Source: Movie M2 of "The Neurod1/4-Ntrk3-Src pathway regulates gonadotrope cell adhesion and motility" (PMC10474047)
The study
The authors ask what the transcription factors NEUROD1 and NEUROD4 do in αT3-1 cells, a mouse line modelling immature pituitary gonadotropes. With CRISPR/Cas9 they deleted part of the Neurod1 coding sequence and a Neurod4 enhancer, giving a double mutant line (ΔΔ).

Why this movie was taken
M1 and M2 are cited together for the live-cell tracking assay comparing wild-type and ΔΔ cells. The supplied caption does not give the genotype; from the order in the text M2 is most likely ΔΔ, but this is not certain. Cells were seeded on Matrigel-coated plastic, left to attach and filmed at 37 °C, 5% CO2. For the assay they were transfected with H2B-mCherry to mark nuclei for tracking, but the frames shown are greyscale transmitted-light images (phase-contrast in appearance) with no visible colour channel. Single panel, 132 frames. The assay lasted 16 h; whether the file covers all of it, the frame interval and the scale are not given. No clock or scale bar is visible.

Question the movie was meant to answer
How do individual cells behave and change position on the coated surface over time?

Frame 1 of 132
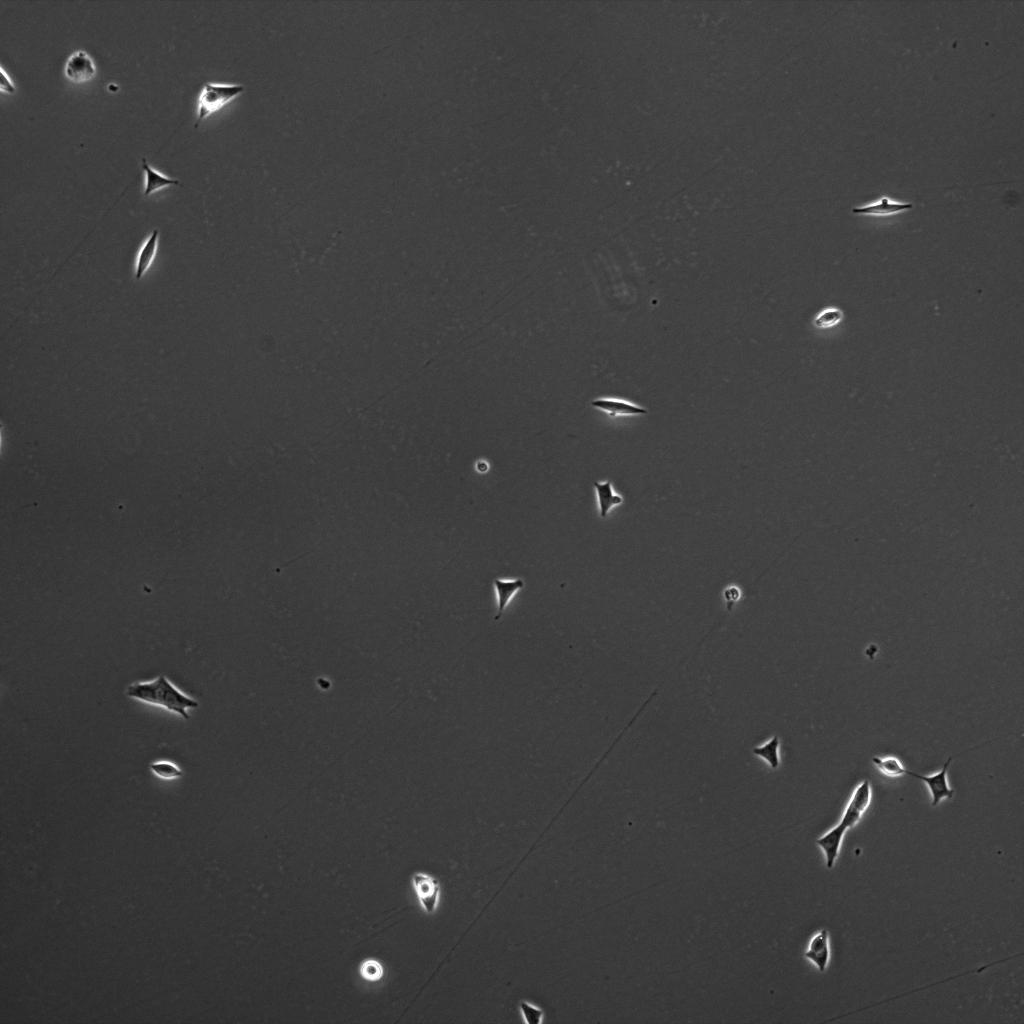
These are αT3-1 cells, an immortalised mouse line held at an immature gonadotrope stage: from other work, they express the glycoprotein hormone α-subunit and the GnRH receptor but little or no LHβ or FSHβ. To crawl on Matrigel, which is rich in laminin and collagen IV, such cells typically grip through integrins, push out actin-driven protrusions and use myosin to pull the rear forward. NEUROD1 and NEUROD4 are bHLH transcription factors, and tracking tests whether losing them alters this motility; these cells are probably the double mutant, though the genotype is not stated.

Most cells have already attached and spread, but modestly. Many are two-ended spindles, while others are triangular or star-shaped, with inward-curving edges between pointed corners, as expected when a contractile cortex pulls against adhesions at the tips. No cell shows an obvious broad lamella. A few are round and phase-bright, so they are weakly attached, dividing or dying; one frame cannot say which.

The cells are sparse, so most should move without neighbours constraining them. Two exceptions are a pair joined by a thin process and another touching end to end, possibly sisters or chance contacts. The long straight lines are probably scratches in the plastic rather than cell processes. Direction and speed cannot yet be judged.

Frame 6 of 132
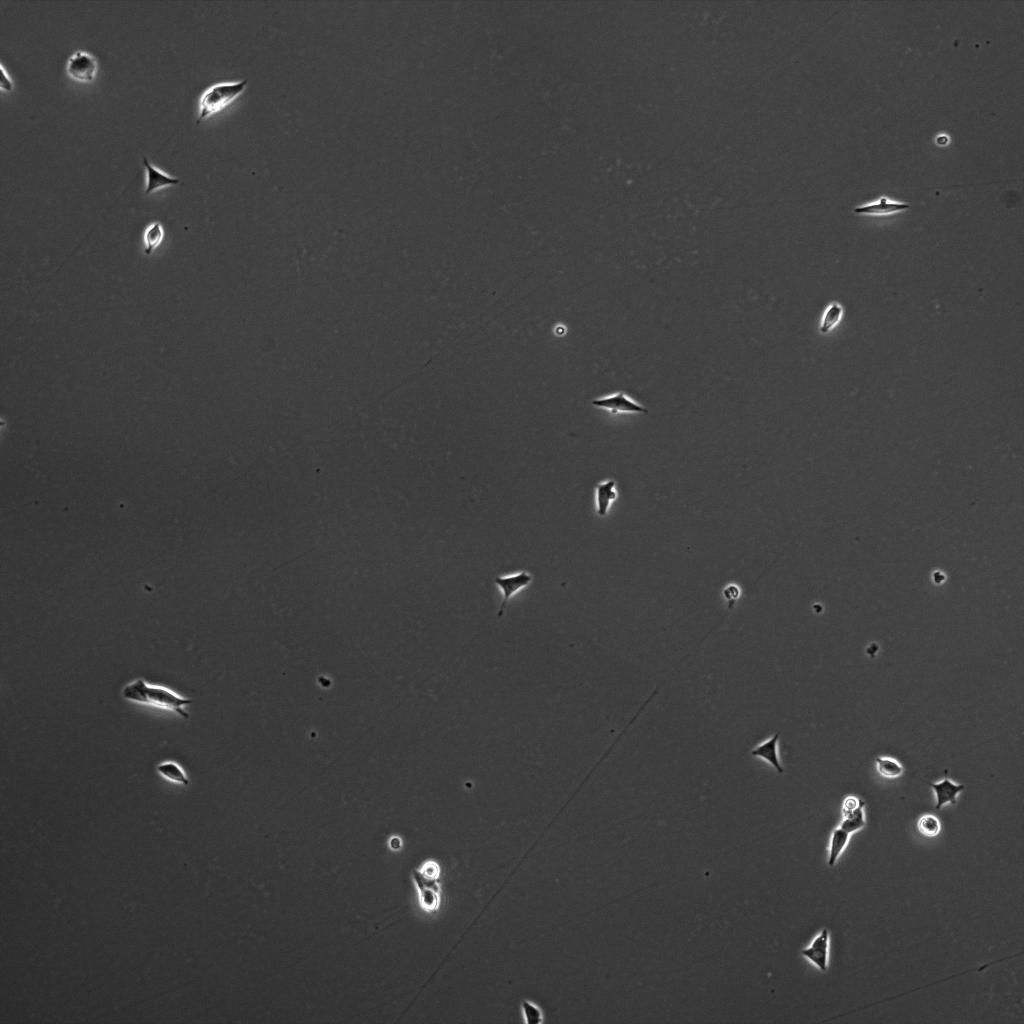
The attached cells are remodelling their shape more than they are travelling: over these few frames most stay within about a body length of where they began. One triangular cell near the middle widens a protruding corner while its narrow tail barely shifts, as expected if actin pushes the front before the rear adhesion lets go. The spindle near the upper-left group does the opposite: its lower end retracts within the first couple of frames and the cell stays compact, probably because adhesions failed under myosin tension; early mitotic rounding is possible.

The thin link in the lower-right pair disappears, and the star-shaped partner also loses its long arm, so the contact was transient. In the neighbouring end-to-end pair, the upper cell shortens and a round, phase-bright body now sits on it; rounding or a settled cell could explain this.

Several isolated round bodies vanish or appear elsewhere between frames, so at least some round cells are unattached and carried by the medium. One probably settles: a free phase-bright ball near the bottom disappears just as a similar ball lodges on the tip of the bottom cell and stays, so that cell now carries two balls. The drift of free bodies is not migration.

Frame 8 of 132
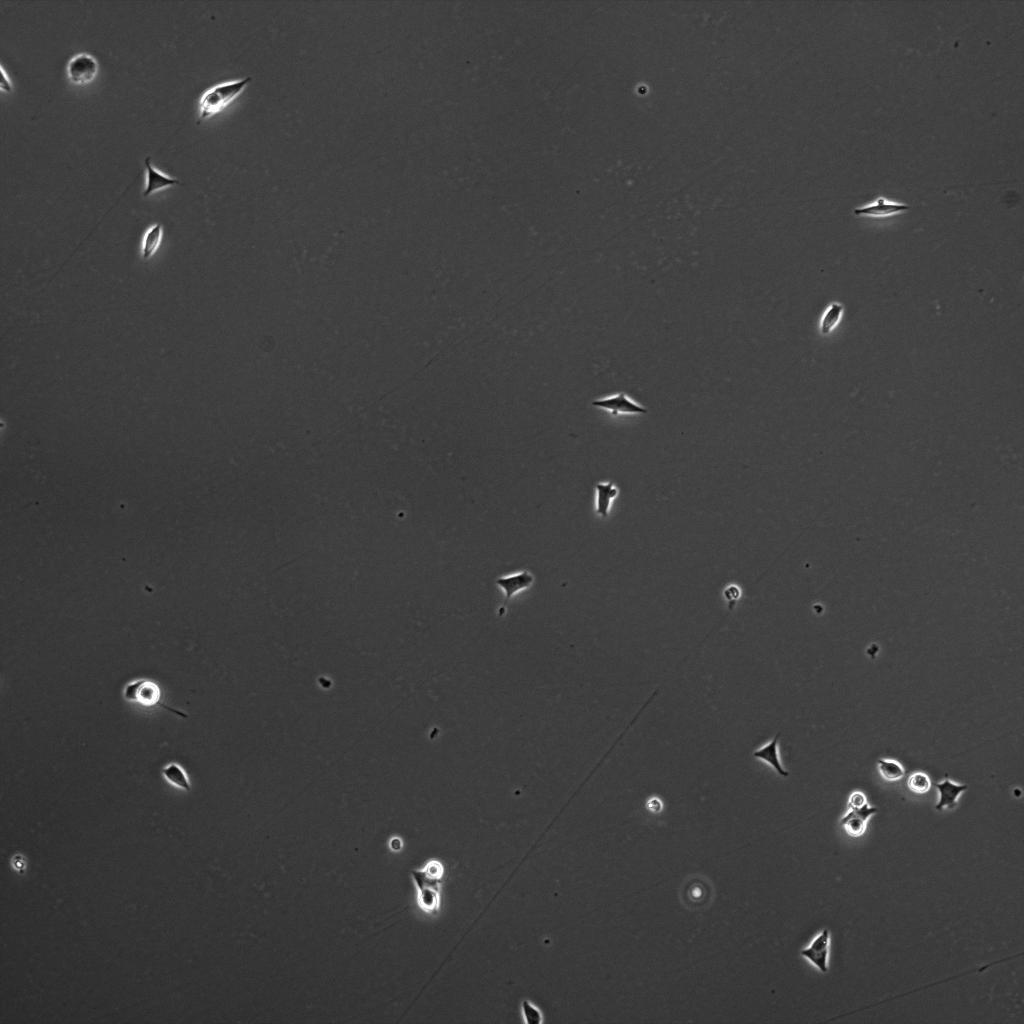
Two attached cells abruptly lose their spread shape, each within a single frame interval, and stay round in the next frame. The lower spindle of the end-to-end pair draws in its tapered end and becomes a phase-bright ball against its neighbour. Beside the left edge, the long cell body also rounds up, leaving a thin process that is probably still anchored; a darker, flat part remains beside it, so this was perhaps two cells. Mitotic entry could explain both: in other cells, adhesions disassemble, cortical actomyosin stiffens and retraction fibres stay behind. Contractile detachment or early death remain possible until they divide, respread or bleb.

The triangular cell's tail narrows to a thin neck with a small terminal swelling, suggesting that its rear adhesion still holds under tension. The compact upper-left spindle lengthens slightly, making my earlier suggestion of mitotic rounding there less likely. Most other attached cells barely move, so shape change still outweighs net migration.

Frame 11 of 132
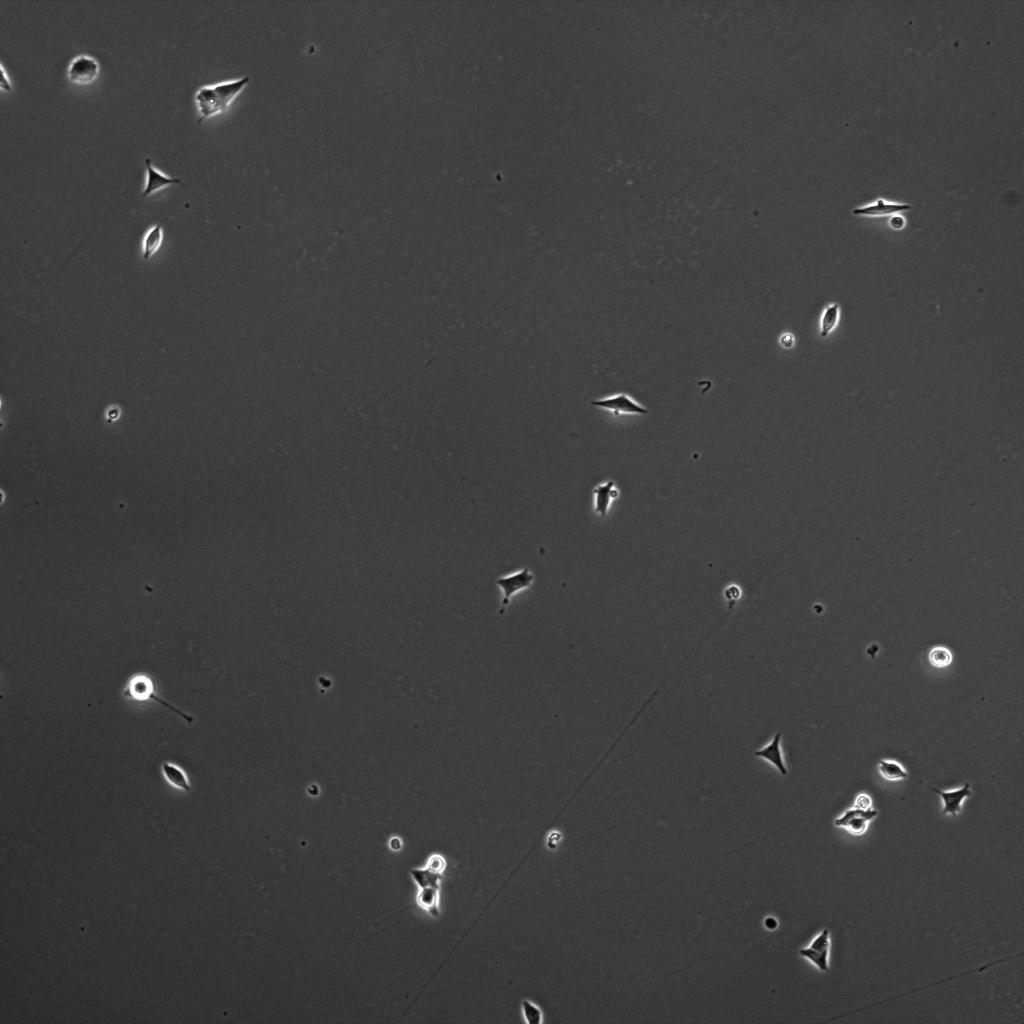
The cell that rounded up near the left edge is still withdrawing its spread body: the darker flat part beside it is nearly gone, so this was probably one cell rather than two. Its trailing process becomes longer and thinner as the ball shifts away, suggesting a still-anchored tip. Persistent rounding keeps mitosis plausible, but no division has occurred.

The rounded member of the end-to-end pair now lies beneath a broader, two-pointed outline. Either it is respreading or its neighbour is extending over it; respreading would argue against mitosis.

The large upper-left cell flattens and widens its blunt end while its opposite tip stays put, consistent with actin-driven spreading on new adhesions. In the central triangular cell, the tail swelling moves toward the body but a fine strand still reaches the old anchor.

A round cell leaves the space between the lower-right spindle and star, and the star now shows a thin process reaching toward the spindle but ending short of it. The link had already gone before the round cell drifted between them, so the star has probably pushed out this process afresh, and the earlier contact was transient.

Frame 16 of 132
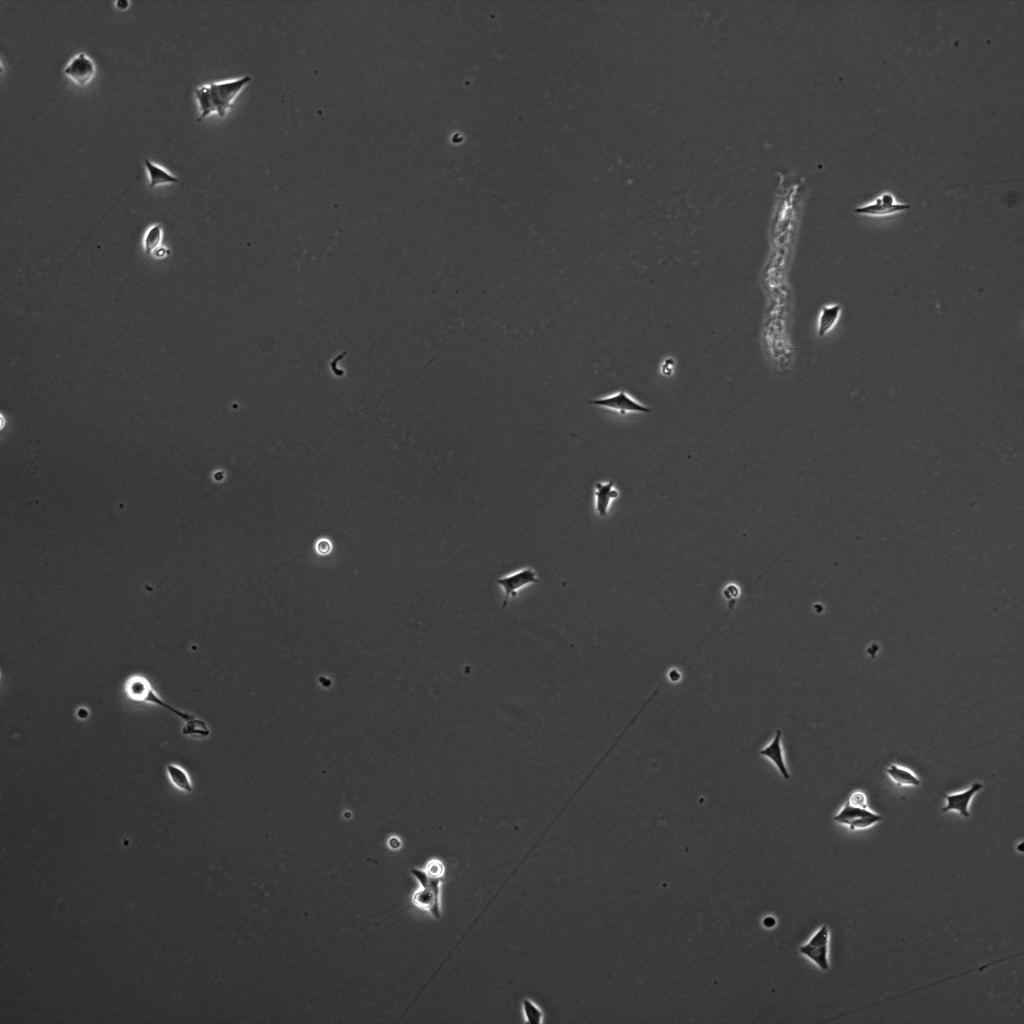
The rounded member of the end-to-end pair loses its ball shape about seven frames after rounding: it shows two small bright lobes for one frame, closes up again, and flattens into a broad two-pointed outline shared with its neighbour, with the smaller round body still on top. The lobes could be a cleavage furrow that started and reversed, or simple respreading seen through overlapping cells; no separate daughters appear. The round cell near the upper-left edge pushes out corners that come and go, so its adhesions are probably too weak to hold a spread shape.

By contrast, the left-edge cell stays rounded on its process; the crumpled body at the tip arrives in the last frame and is probably drifting material, not a new protrusion. A small ring-like body drifting near the compact upper-left spindle sticks to its flank and stays there, so cells can capture loose bodies from the medium.

The central triangular cell shortens its tail as its opposite end extends. The lower-right star withdraws its thin process and shifts away from the spindle, which elongates and moves the same way. The long granular strip appears whole in one frame, too abruptly for cell growth, so it is probably drifting debris.

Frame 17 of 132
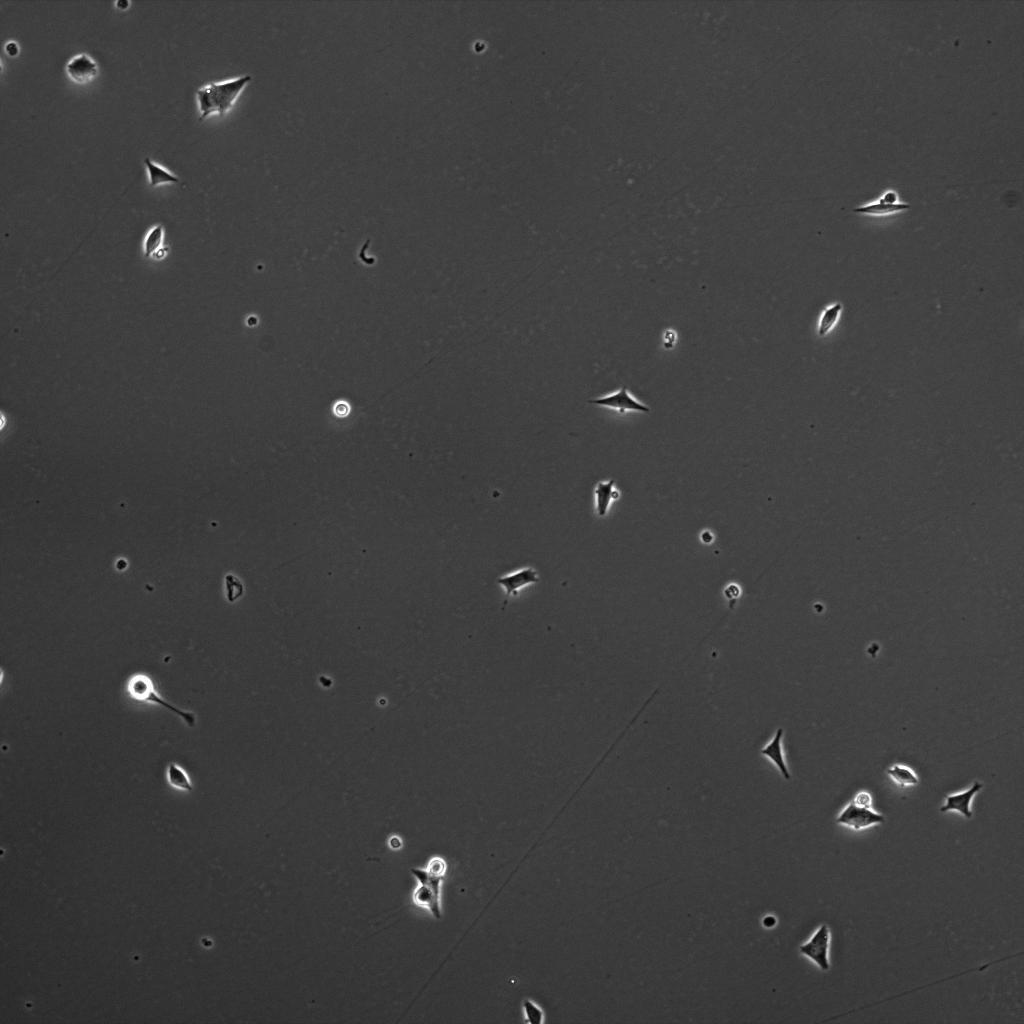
The attached cells hold their grip while unattached material is swept past them, which separates adhesion from passive transport. Several free bodies, including the bright ring-like cell and the curved fragment, shift by several cell widths in much the same direction, as expected if the medium is flowing. The crumpled body has left the left-edge cell's process, and a similar one lies farther along that direction, supporting drift. The process remains, ending in a small flared foot that is probably its last adhesion, and the cell body is still round and undivided. The small round bodies on other cells also stay, so they are probably stuck to them.

The respread cell of the end-to-end pair flattens further, with a broader, less bright body. The upper-left round cell loses its sharp corners for a wider, uneven rim, perhaps because actin-driven spreading is now less confined to a few points. Most other attached cells barely move.

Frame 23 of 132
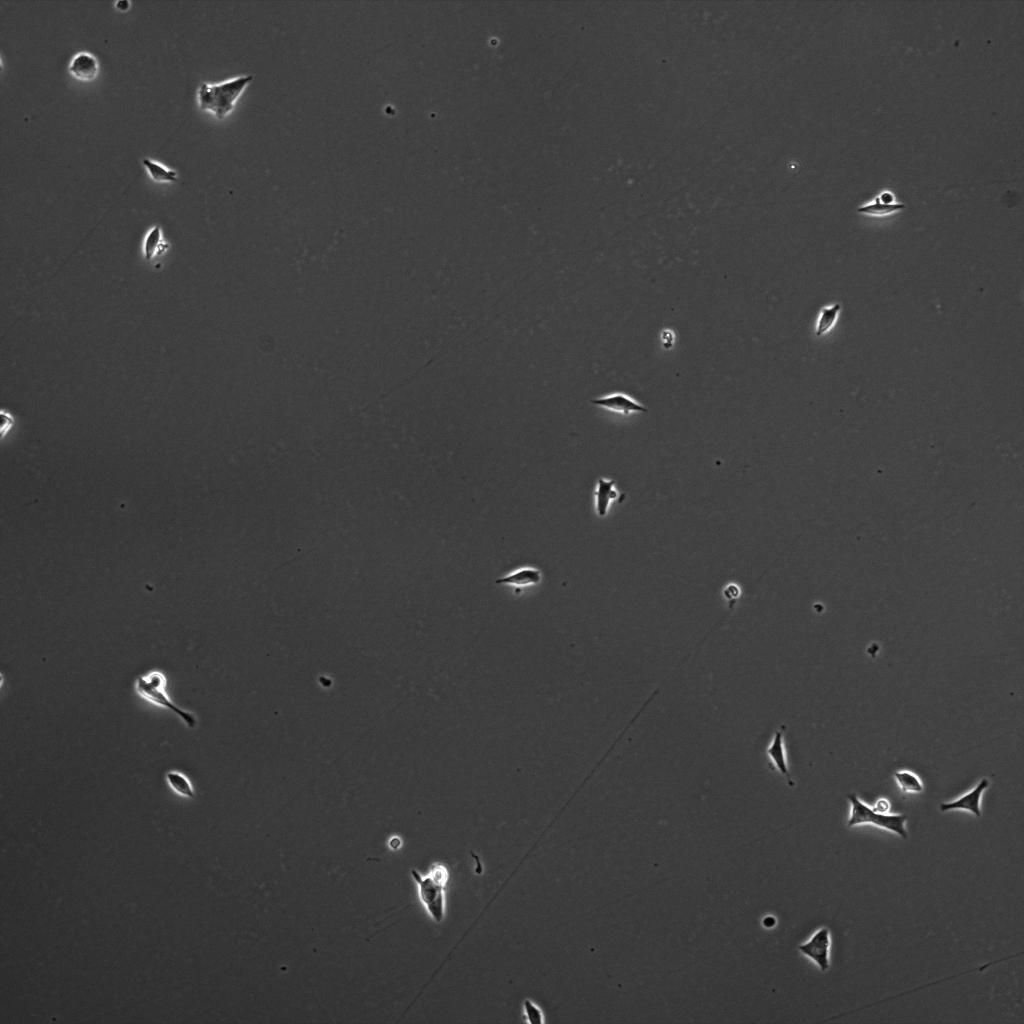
The left-edge cell leaves its rounded state in a way that keeps mitosis in play. Thirteen frames after rounding, it draws out for one frame into a lumpy, phase-bright body about two ball-widths long, then pulls back into a ball and next shows two rounded lobes. In the last frame a flat body extends along the process while a smaller round body sits at the far end. A cell elongating in anaphase and starting to cleave would do this; violent blebbing before respreading, or two cells that overlapped from the start, could also explain it. The foot holds its place, probably giving the flat body an anchor for rebuilding adhesions.

The end-to-end pair, whose two cells have lain over each other, stretches from one compact outline into a concave, two-ended shape and shifts by roughly half its length. Its small round body moves with it, so it is attached to one of the cells. The central triangular cell loses its tail late in the interval and becomes a spindle, as expected if the old adhesion released. The upper-left round cell becomes smoother and rounder again, so its spreading has not progressed.

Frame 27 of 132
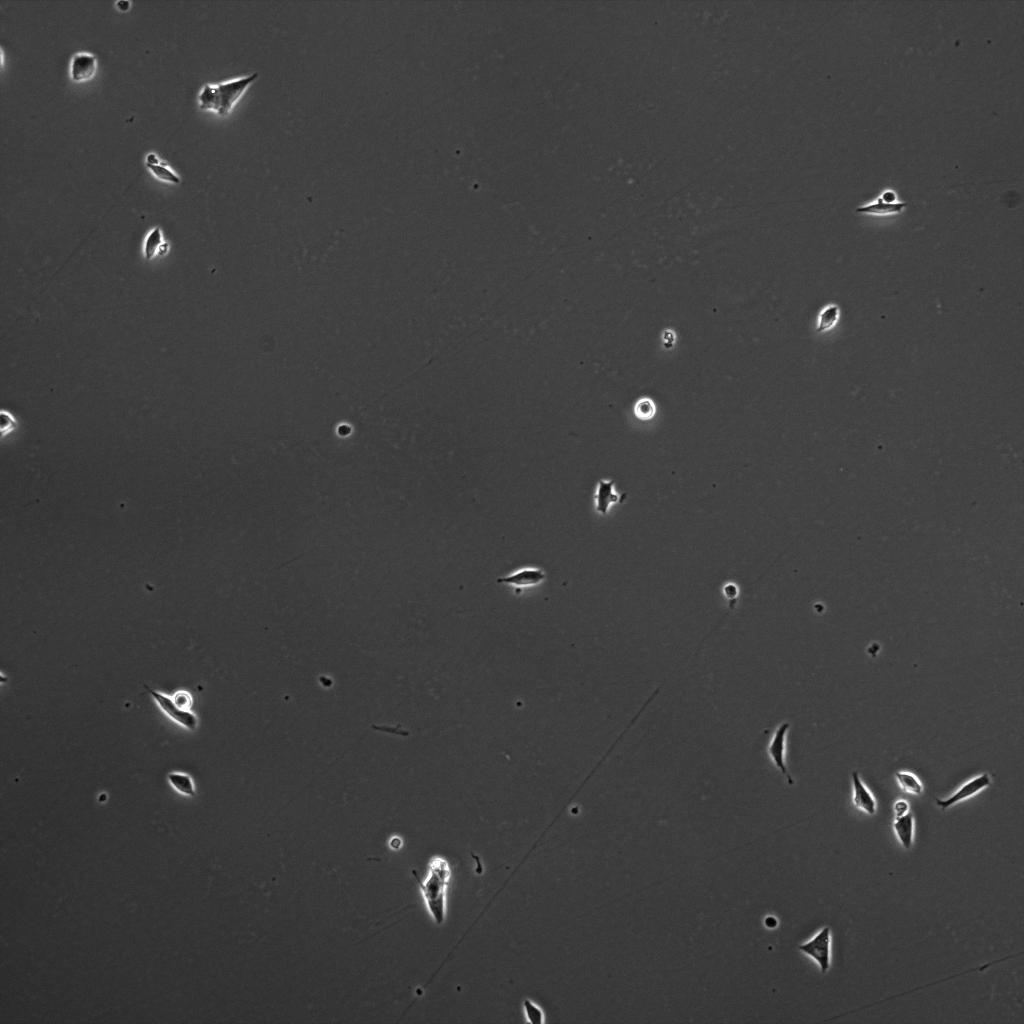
The lower-right outline separates into two cells. Its waist thins over several frames until, in the last, two short spindles lie apart, one still carrying the round body. These are most likely the two members of the original end-to-end pair, which slid over each other and now pull apart by opposed traction, so the split adds no new cell. The neighbouring star gives up a corner and becomes a spindle, consistent with losing one adhesion while two others hold.

The spindle above centre shortens, then becomes a phase-bright ball within one frame interval and stays round. It leaves no obvious process, making it a good mitotic candidate. In other cells, integrin adhesions are dismantled at mitotic entry [PMC9106588], but interphase cells that lose some adhesion can round up in a very similar way [PMC10165398], so shape alone cannot decide.

The left-edge cell regains a full spindle shape. The bright cap resolves into a distinct round body that shifts along its flank, so it is probably a second cell, either a daughter or a partner that was there before, rather than an unspread part.

